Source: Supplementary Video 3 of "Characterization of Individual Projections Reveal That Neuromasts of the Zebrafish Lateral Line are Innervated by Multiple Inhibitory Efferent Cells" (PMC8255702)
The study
The authors use mosaic transgenic labelling in zebrafish embryos and larvae to trace hindbrain inhibitory efferent neurons that project to the lateral line, whose sensory organs (neuromasts) contain hair cells that detect water flow.

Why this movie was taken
It is one of several higher-magnification time-lapses of efferent processes at a single neuromast along the posterior lateral line. The anaesthetised Tg(HGn39D; dmrt3a:GAL4;UAS:tdTomato) fish is mounted in agarose; no other treatment is stated. Cyan: sensory afferents (eGFP). Magenta: inhibitory efferents (tdTomato, mosaic, so not every efferent cell is labelled). Top panel: both channels; bottom panel: efferents only. Printed clock (hh:mm) from 00:00 to 13:50; 167 frames, about 5 min apart. Scale bar 20 µm. Probably confocal, 63x; the exact age is not stated for this movie.

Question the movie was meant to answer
How do inhibitory efferent processes behave over time relative to the sensory afferents, along the nerve and at the neuromast?

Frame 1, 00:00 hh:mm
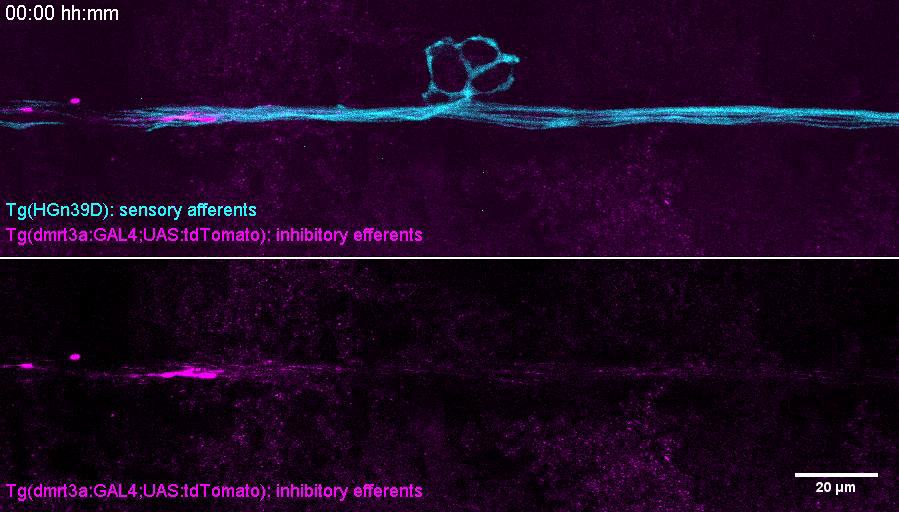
The posterior lateral line nerve carries signals in both directions. Sensory afferents, whose cell bodies sit in a ganglion behind the ear, relay water-flow signals from neuromast hair cells to the hindbrain. Efferent neurons in the hindbrain send axons out along the same nerve, and from other work the inhibitory, cholinergic ones are known to dampen hair cells, for instance while the fish swims. The movie asks how those efferent axons travel along the afferents and whether they enter the neuromast.

At the start, the afferent side is already built: several eGFP axons run as a loose bundle past the neuromast, and a short branch leaves the bundle and opens into rounded loops, probably around the bases of unlabelled hair cells. The efferent side lags behind. A tdTomato process lies within the afferent bundle and ends in a swelling about 15 µm long, roughly 60 µm short of the branch point, with only thin, faint signal trailing behind it. This is probably a growth cone using the afferents as a track, with the hindbrain on the side it comes from; only movement will confirm that. The neuromast shows no clear efferent process. Very faint tdTomato streaks already run in the nerve beyond the neuromast. The equally bright afferent loops show none, so bleed-through is an unlikely explanation; dim efferents may have passed earlier, and mosaic labelling can hide others.

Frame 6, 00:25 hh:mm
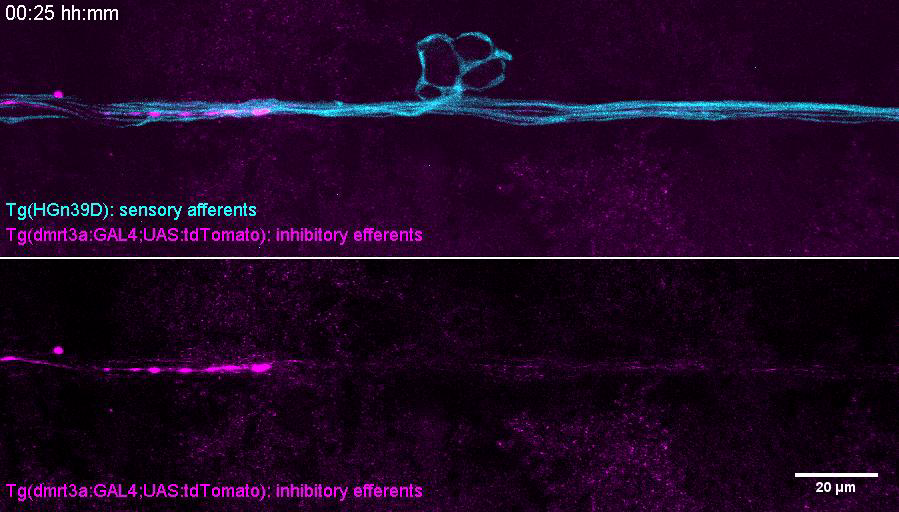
The tdTomato-labelled efferent axon is extending along the afferent bundle toward the neuromast, which supports reading its swelling as a growth cone. Allowing for slight drift of the fish, its tip gains about 15 µm in 25 minutes, or 35-40 µm per hour, and now lies roughly 40 µm short of the branch point. The growing end stays within the bundle, so the afferents, or the glia around them, probably provide its track.

The broad swelling lengthens into a slender process with a string of beads behind a compact, bright tip. Probably the leading end pushes forward while membrane and cytoplasm are gathered into a new axon shaft, with the beads holding organelles or material in transit. A thin shaft is now clearer behind it, supporting a headward origin. The isolated round spot beside the nerve does not advance, and may be debris or part of another cell.

The afferent loops keep their basic layout, and no clear efferent process has entered the neuromast.

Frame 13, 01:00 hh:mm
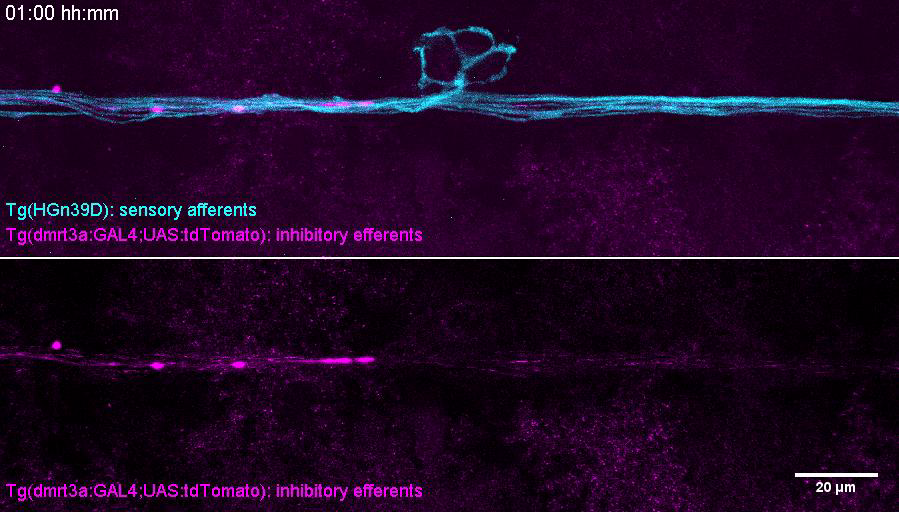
The labelled efferent axon keeps growing along the afferent bundle. Its leading end gains about 25 µm in 35 minutes (roughly 43 µm per hour), bringing it to about 20 µm short of the neuromast branch point. Growth is uneven: a quick advance slows around 00:35-00:40, speeds up by 00:50, then slows again. Such surges and lulls probably reflect changing grip on the afferents or accompanying glia as the growth cone's cytoskeleton pushes forward.

The growing end stays slim and becomes two elongated swellings joined in line, with no side branch. Behind it, the axon has thinned to a faint shaft with two prominent beads. These hold almost still while the tip moves on, and smaller swellings between them fade, so the lasting beads look like local stores of cytoplasm or membrane rather than the cargo in transit I suggested earlier. Additional faint strands may be other, dimmer efferents.

The afferent loops keep their layout, and no labelled efferent has entered the neuromast.

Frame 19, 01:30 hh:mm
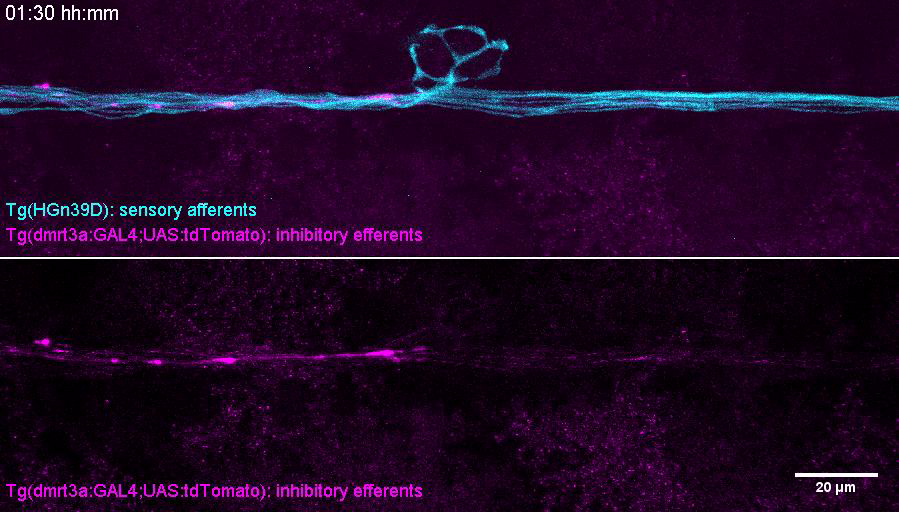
The labelled efferent axon has almost reached the neuromast branch point, and its growth cone is changing from a slim advancing form to a forked, exploring one. A thin, beaded extension reaches ahead at 01:05, and by 01:10 brighter cytoplasm has filled the process to within about 2 µm of its end. The leading end then broadens and splits into prongs from 01:20.

Allowing for drift, the faintest tips gain about 14 µm in 30 minutes and lie roughly 5-8 µm short of the branch point, but the bright body gains only about 6-8 µm, well below its earlier pace. Growth cones elsewhere often slow and widen where paths diverge, so this one may be sampling both the nerve and the afferent branch, possibly with local cues from the neuromast. The upper prong angles along afferents leaning toward the neuromast, but the afferent stalk beyond it carries no tdTomato above its surroundings, so it has not entered.

Behind the tip, one bead elongates, another shrinks and a small new one appears farther back, so these stores are less static than I suggested. The afferent loops keep their basic layout.

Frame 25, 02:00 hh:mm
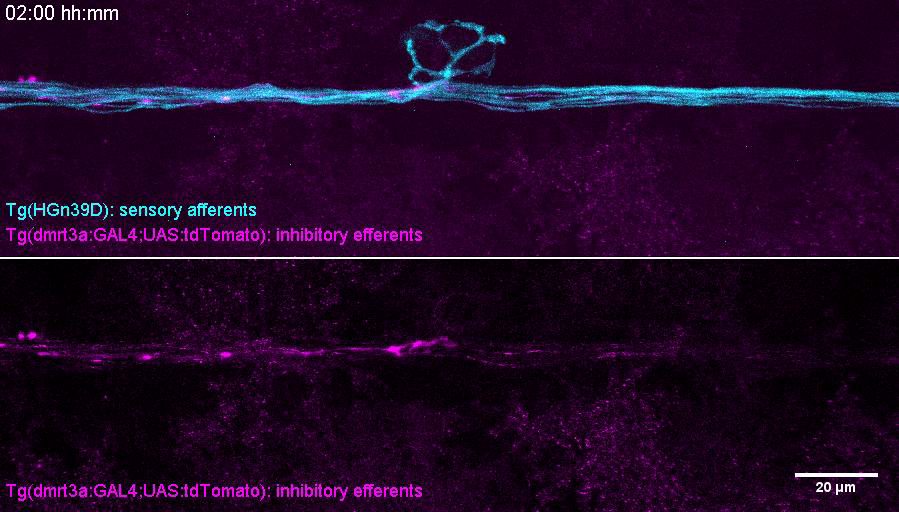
The labelled efferent axon reaches the neuromast branch point, and its front now leans toward the afferent branch. Growth is halting: a forked tip gains little until about 01:45, a bright prong then pushes forward by 01:50, and the tip nearly stalls through 02:00. Allowing for drift, the tip gains about 8 µm and the thick body behind it about 4 µm, still far below the earlier pace.

By 02:00 the front is a thin, lumpy strip ahead of a compact swelling. It angles with the afferents that climb into the neuromast, so the growth cone is probably gripping those fibres while cytoplasm follows slowly. This could be the start of a turn, but the same fibres run beside the main nerve here and no tdTomato process clearly enters the loops, so its choice remains open.

Farther back, the largest bead shrinks and rounds up, consistent with its contents being redistributed. Faint streaks beyond the branch point are probably dim efferents already in the nerve.

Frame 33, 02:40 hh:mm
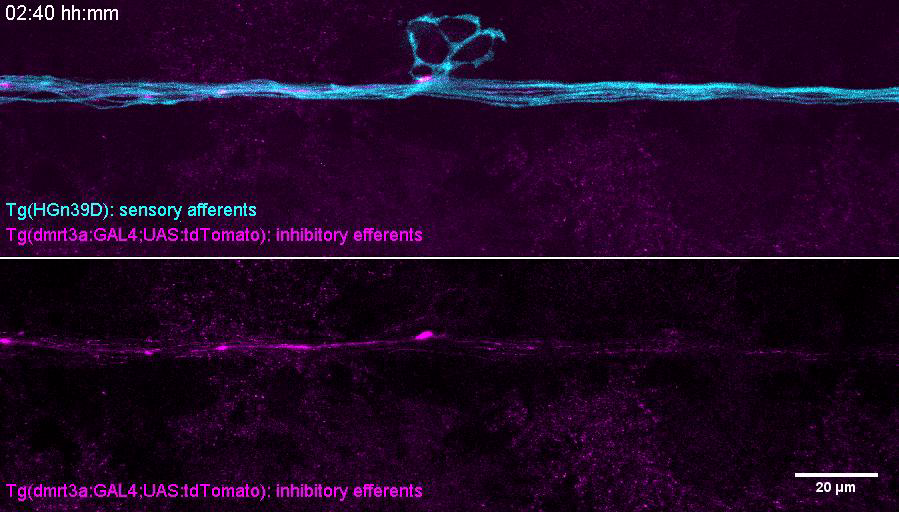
The labelled efferent's growth cone gathers its bulk at the foot of the neuromast, while a fainter front may already be feeling ahead along the nerve. Its tip gains about 3-4 µm by 02:05 and the front is broad and lumpy at 02:15. At 02:20 it is a spindle with one short upturned prong, and a dim tdTomato strand runs on tailward to about 10 µm past the branch point; a streak lies 8-16 µm beyond at 02:25. From 02:25 the bright part is a compact swelling, smaller again by 02:40.

That swelling ends about 5 µm behind the 02:00 tip and sits against the smallest, lowest afferent loop, at the nerve's edge, with no process clearly among the upper loops. The next swelling behind it does not move up: it shifts 2-3 µm headward and is gone by 02:30. Probably the cone's side prongs collapse while one spot keeps its hold. The tailward strand is so faint that it could also be another efferent.

Farther back the shaft looks more continuous, and a long swelling forms there, so material is being redistributed, partly headward. A granular body that crosses about 100 µm between 02:15 and 02:25 is probably a passing cell, far too fast for axon growth.

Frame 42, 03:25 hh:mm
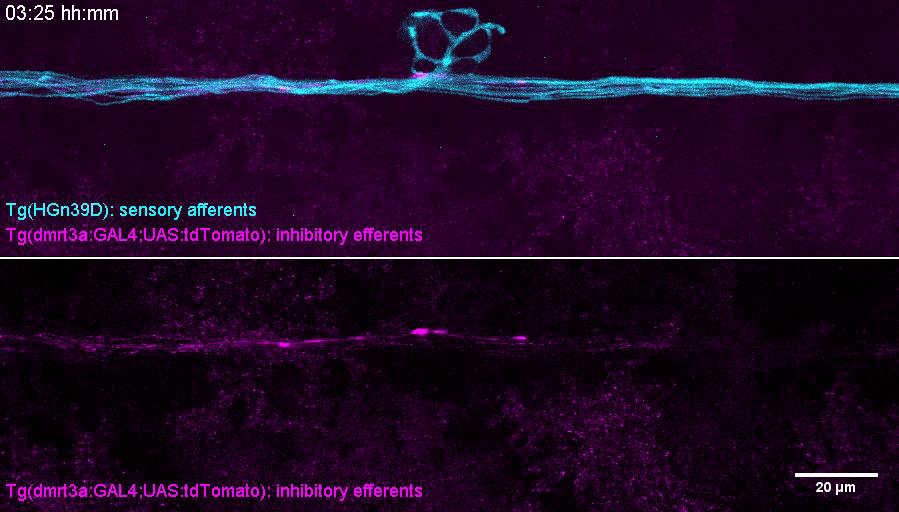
The labelled efferent's bulk stays parked at the foot of the neuromast while a thin front runs out along the nerve and is then pulled back. From 02:45 to 02:55 fine tdTomato strands and beads in the nerve brighten, reaching about 27 µm past the branch point, and at 03:00 a bright swelling ends there at about 30 µm. It then moves headward, to about 21 µm by 03:10 and 17 µm by 03:25, roughly 30 µm per hour and in the direction opposite to growth. This looks like a growth cone that advanced dimly past the neuromast and is retracting. Because no continuous strand yet joins it to the parked body, it could belong to a second efferent.

The parked body is not quiescent. By 02:55 a second swelling appears just ahead of it, and the two persist to 03:25. They lie along the nerve's edge rather than rising into the loops, weakening my earlier case for a turn.

Behind the cone, one bead stretches about 5 µm forward by 02:55, then its signal spreads back headward by 03:10-03:20, while another stays almost fixed. Material in the shaft therefore moves both ways. The afferent loops keep their layout.

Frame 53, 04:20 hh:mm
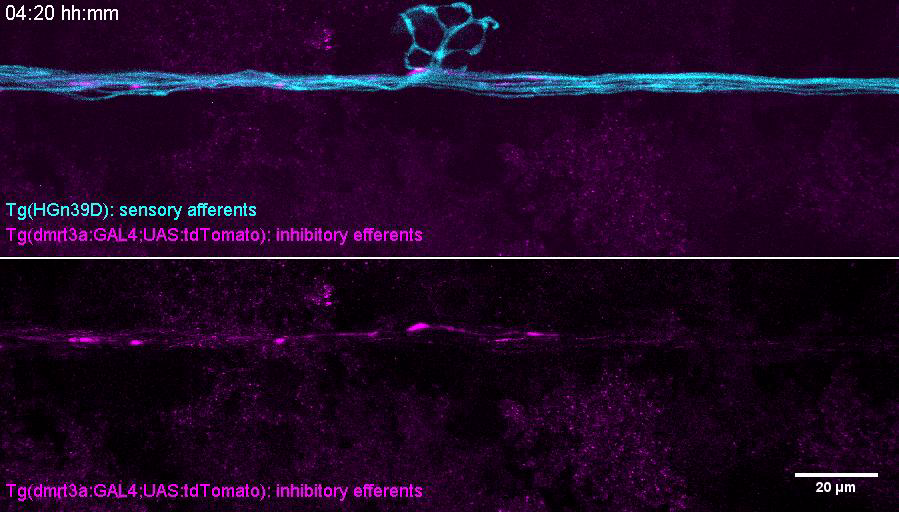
The labelled efferent pathway finishes pulling back and then resumes forward growth beyond the neuromast, while the swelling at its foot stays anchored. The tailward swelling keeps moving headward, from about 17 µm past the branch point at 03:25 to about 13 µm by 03:50-04:00. At 04:05 a compact swelling lies at about 20 µm, and by 04:20 it stretches into thin segments reaching 25 µm or more. From 04:10 a tdTomato strand runs back from it toward the foot. Retraction followed by renewed advance is typical growth-cone behaviour, so this is probably the growing tip rather than gathered material. The switch falls between two frames, so a different process overtaking it cannot be excluded.

The parked body loses its lumpy front by 04:10 and tapers into a thin strand along the nerve; it may be a retained varicosity or future branch site on the same axon, but a second efferent remains possible.

Headward, new swellings appear by 03:45 and lie closer to the neuromast by 04:20, while the older bead barely moves. These are probably material moving tipward or follower growth cones; their identities cannot be tracked securely between frames. The afferent loops keep their basic layout, and no tdTomato process clearly enters them.

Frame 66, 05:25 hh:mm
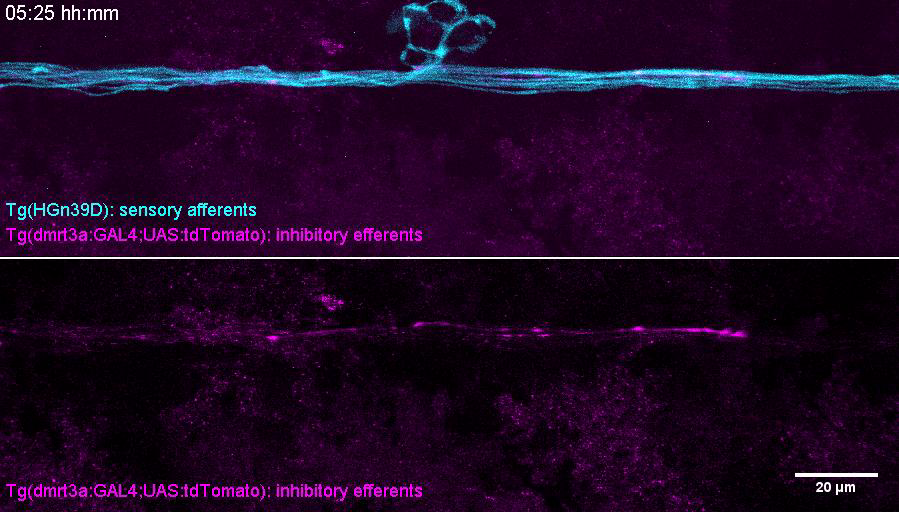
The labelled efferent axon returns to rapid growth along the main nerve, carrying its leading tip well past this neuromast. The tip gains about 45 µm in 65 minutes (roughly 42 µm per hour), matching its earlier approach rate. It is fastest from 04:30 to 04:50, at about 12 µm per 10 minutes, then slows until about 05:05 before picking up again. The fast, slender front becomes a lumpy, possibly forked tip by 05:25, still within the afferent bundle, so the growth cone is probably using the same track.

A thin, nearly continuous tdTomato strand now runs through the foot of the neuromast to this tip. That favours one axon, making the formerly parked body a varicosity along its shaft, though overlapping efferents are not excluded. That body shrinks and dims while beads form behind the tip, and one stays almost fixed from about 05:05. Its cytoplasm and membrane probably feed the extending shaft.

No labelled process clearly enters the loops, so this neuromast is bypassed for now; a later side branch remains possible.

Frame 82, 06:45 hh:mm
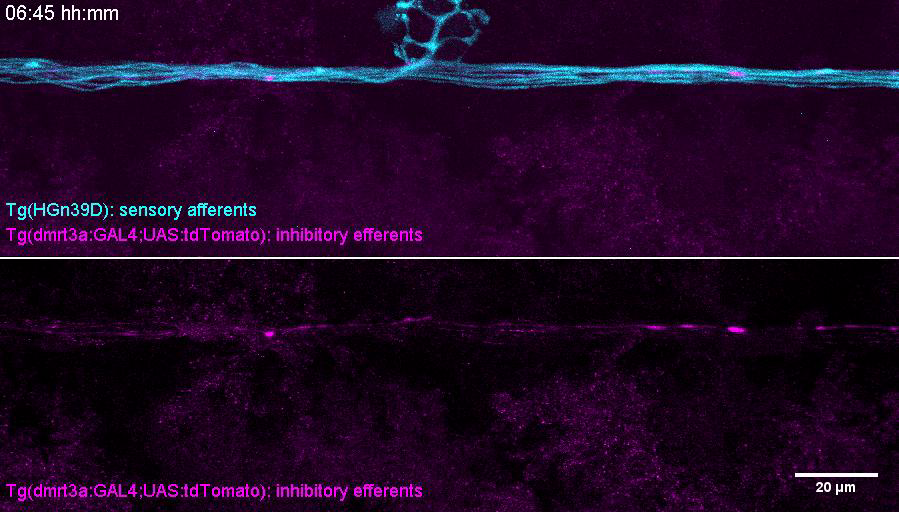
The labelled efferent axon goes on tailward without stopping, leaving this neuromast behind. Its tip thins into a dim front beyond the old bright end, gains about 30 µm by 06:05 and leaves the field around 06:20, so it averages roughly 40 µm per hour, as before. It stays along the afferent bundle throughout.

The bright front seen at 05:25 does not travel with it. By 05:50 that material has condensed into a compact swelling near the same place, which stays almost fixed through 06:45 while smaller beads around it stretch or fade. The cone probably pushes ahead while cytoplasm and membrane stay in the new shaft. Because this resembles what happened at the neuromast foot but occurs far from any visible neuromast, my suggestion that the parked body marked a branch site is weakened.

That parked body is now only short, dim segments. The lower afferent loops look more cross-linked, suggesting terminal remodelling or a changed focal depth; no labelled efferent clearly enters them.

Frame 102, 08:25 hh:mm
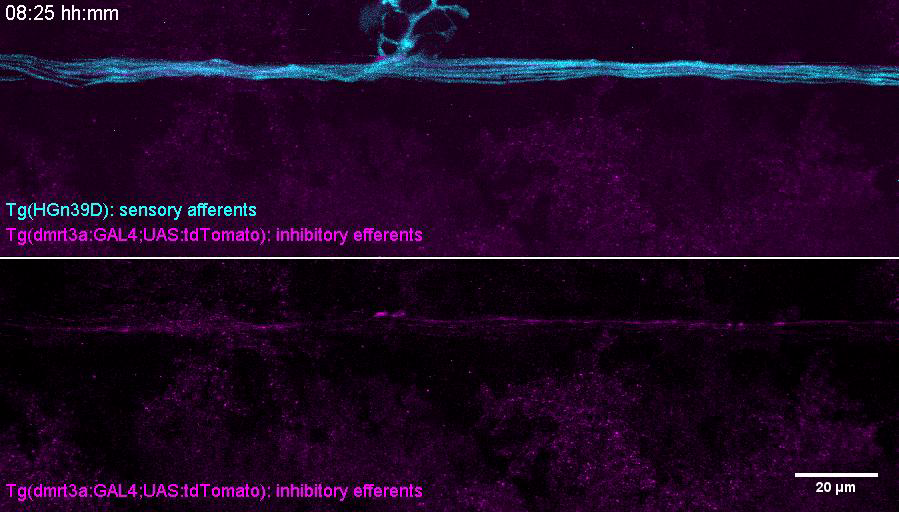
The labelled efferent axon is settling from an outgrowing process into a smoother shaft, while keeping a swelling at the foot of the neuromast. The bright tailward bead vanishes abruptly between 07:05 and 07:10, and its smaller neighbours fade by then too; the prominent headward bead fades gradually, and is gone by about 07:35. They leave a thin, fairly continuous tdTomato strand with small, changeable beads, some of which appear at new places within a few frames. Their contents have probably spread along the shaft or moved on, although another efferent passing along the nerve could also contribute.

The swelling at the foot wavers between compact and drawn-out, dim forms until 07:30, then brightens from 07:35 to a peak at about 08:05-08:30, and shows two short, adjoining segments at 08:25. It keeps its place beside the afferent branch, slightly off the main strand, once drift is allowed for. Such selective renewal revives the branch-site idea I had downgraded: local contact may be stabilising a varicosity or short side bud. No labelled process clearly climbs among the loops. The loops' altered outline is partly drift, so remodelling is uncertain.

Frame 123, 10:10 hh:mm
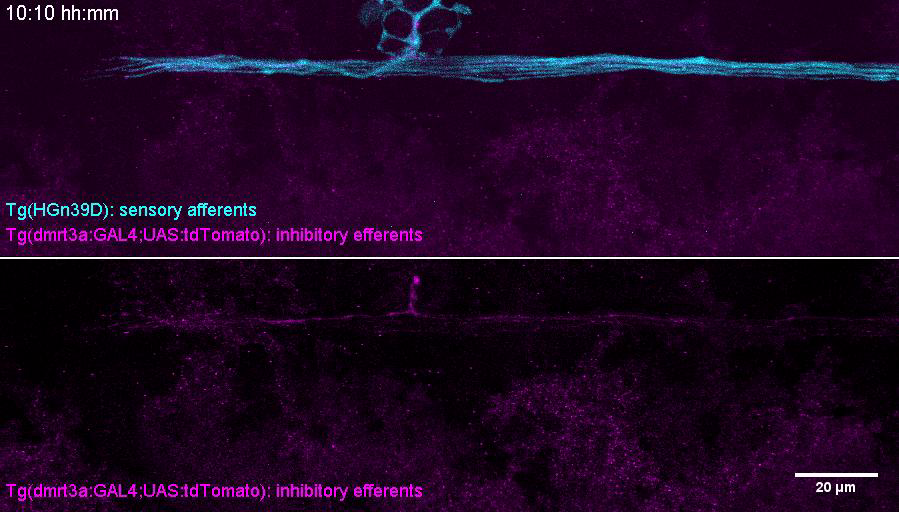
The labelled efferent pathway now innervates this neuromast, sending a process along the central afferent stalk. Signal above the foot is first clear at 09:00, as a short streak part-way up the stalk. It reaches its full height, about 11-12 µm above the branch point, within 10-15 minutes (by 09:10-09:15), far faster than the later changes. From then to 10:10 it does not lengthen: the top settles about 1-2 µm lower while the process brightens roughly fourfold into a continuous shaft with a bulbous tip among the loops. The afferent stalk was just as bright earlier without this signal, so bleed-through is unlikely. Probably a thin process shot up first and then filled with cytoplasm and membrane.

The foot swelling is compact until 08:55, spreads toward the stalk at 09:05 and dims as the process rises, then gathers again at 09:50-10:00 before fading by 10:10. From about 09:40 a short strand links it to the process base. It may supply some of the new material, but not by a simple one-way transfer. The main strand continues tailward, favouring a side branch from the established axon; a second efferent turning in remains possible. The tip may be a growth cone or an early terminal, but contact with hair cells cannot be judged.

The headward bundle fades in both channels, probably from leaving focus rather than retracting.

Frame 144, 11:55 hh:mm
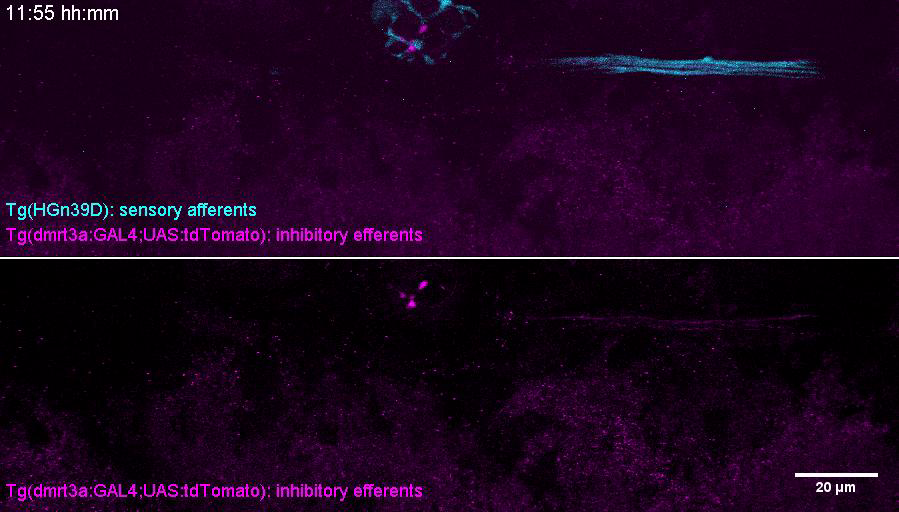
The efferent process inside the neuromast stops lengthening and starts to branch, changing from a single unbranched process into a small, compact arbor among the afferent loops. A short side projection shows low on it at 10:30. By 11:00 tdTomato is concentrated in separate swellings, and by 11:20 the process is clearly three-pronged, with one arm reaching about 7 µm headward. Beyond a swelling part-way along it, that arm dims from 11:30 to 11:40, but it shows again at 11:45 and ends in a bright swelling at nearly the same place at 11:50, before dimming once more. The arm therefore either retracts and regrows along the same path or stays as a thin twig that empties and refills. Two brighter swellings persist to 11:55, about 5 µm apart.

This repeated reaching suggests a terminal sampling its targets. The lasting swellings may be forming presynaptic boutons, which in mature neuromasts contact hair cells (PMC5997450), but without a synaptic marker or visible hair cells that is a guess.

The stalk and most of the nerve fade in both channels, so focus has probably shifted; the swellings' apparent isolation is not evidence of axon breakage. Bright tdTomato bodies in the tailward nerve at 11:00, 11:05 and 11:25 lie tens of micrometres apart, too far for one growth cone, so they are probably fast-moving or briefly gathered material.

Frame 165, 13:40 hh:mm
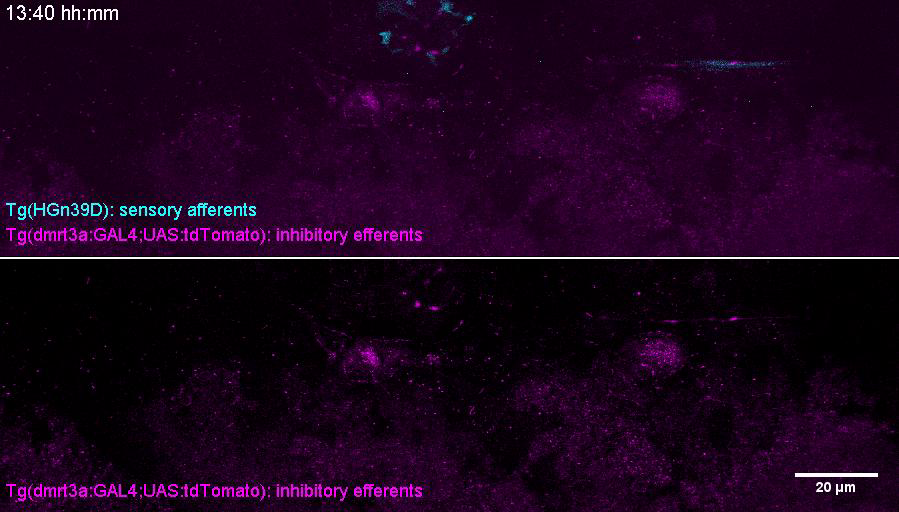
The efferent arbor spreads inside the neuromast, adding arms around the loops rather than only adjusting old ones. Its three swellings persist to 12:10. From 12:25 a short, low tailward arm appears, and at 12:30 a fine strand arches tailward among the upper loops. A swelling marks the end of that upper arm at 12:35-13:05, brightest at 12:45, and again at 13:25-13:40, about 6-7 µm beyond the old upper swelling, so the arm is probably kept although its shaft is rarely visible. The headward arm also lights up again at 12:45-13:05.

The balance among swellings changes. The upper one, formerly the bright tip of the process, dims by more than half from about 12:25, while the low tailward arm becomes a bright swelling. At 13:40 the two brightest are therefore the old lower swelling and this new one, about 4 µm apart. Material may be shifting among boutons as the terminal tests contacts, though a changing focal plane could contribute and no synapses are shown.

In the tailward nerve, a thin tdTomato strand persists through 13:20, so the main axon is retained. Bright beads come and go along it and cannot be linked securely.

Afferents fade as two grainy, rounded patches appear below the nerve, probably skin cells entering a shifted focal plane, so the fading is not evidence of nerve loss.

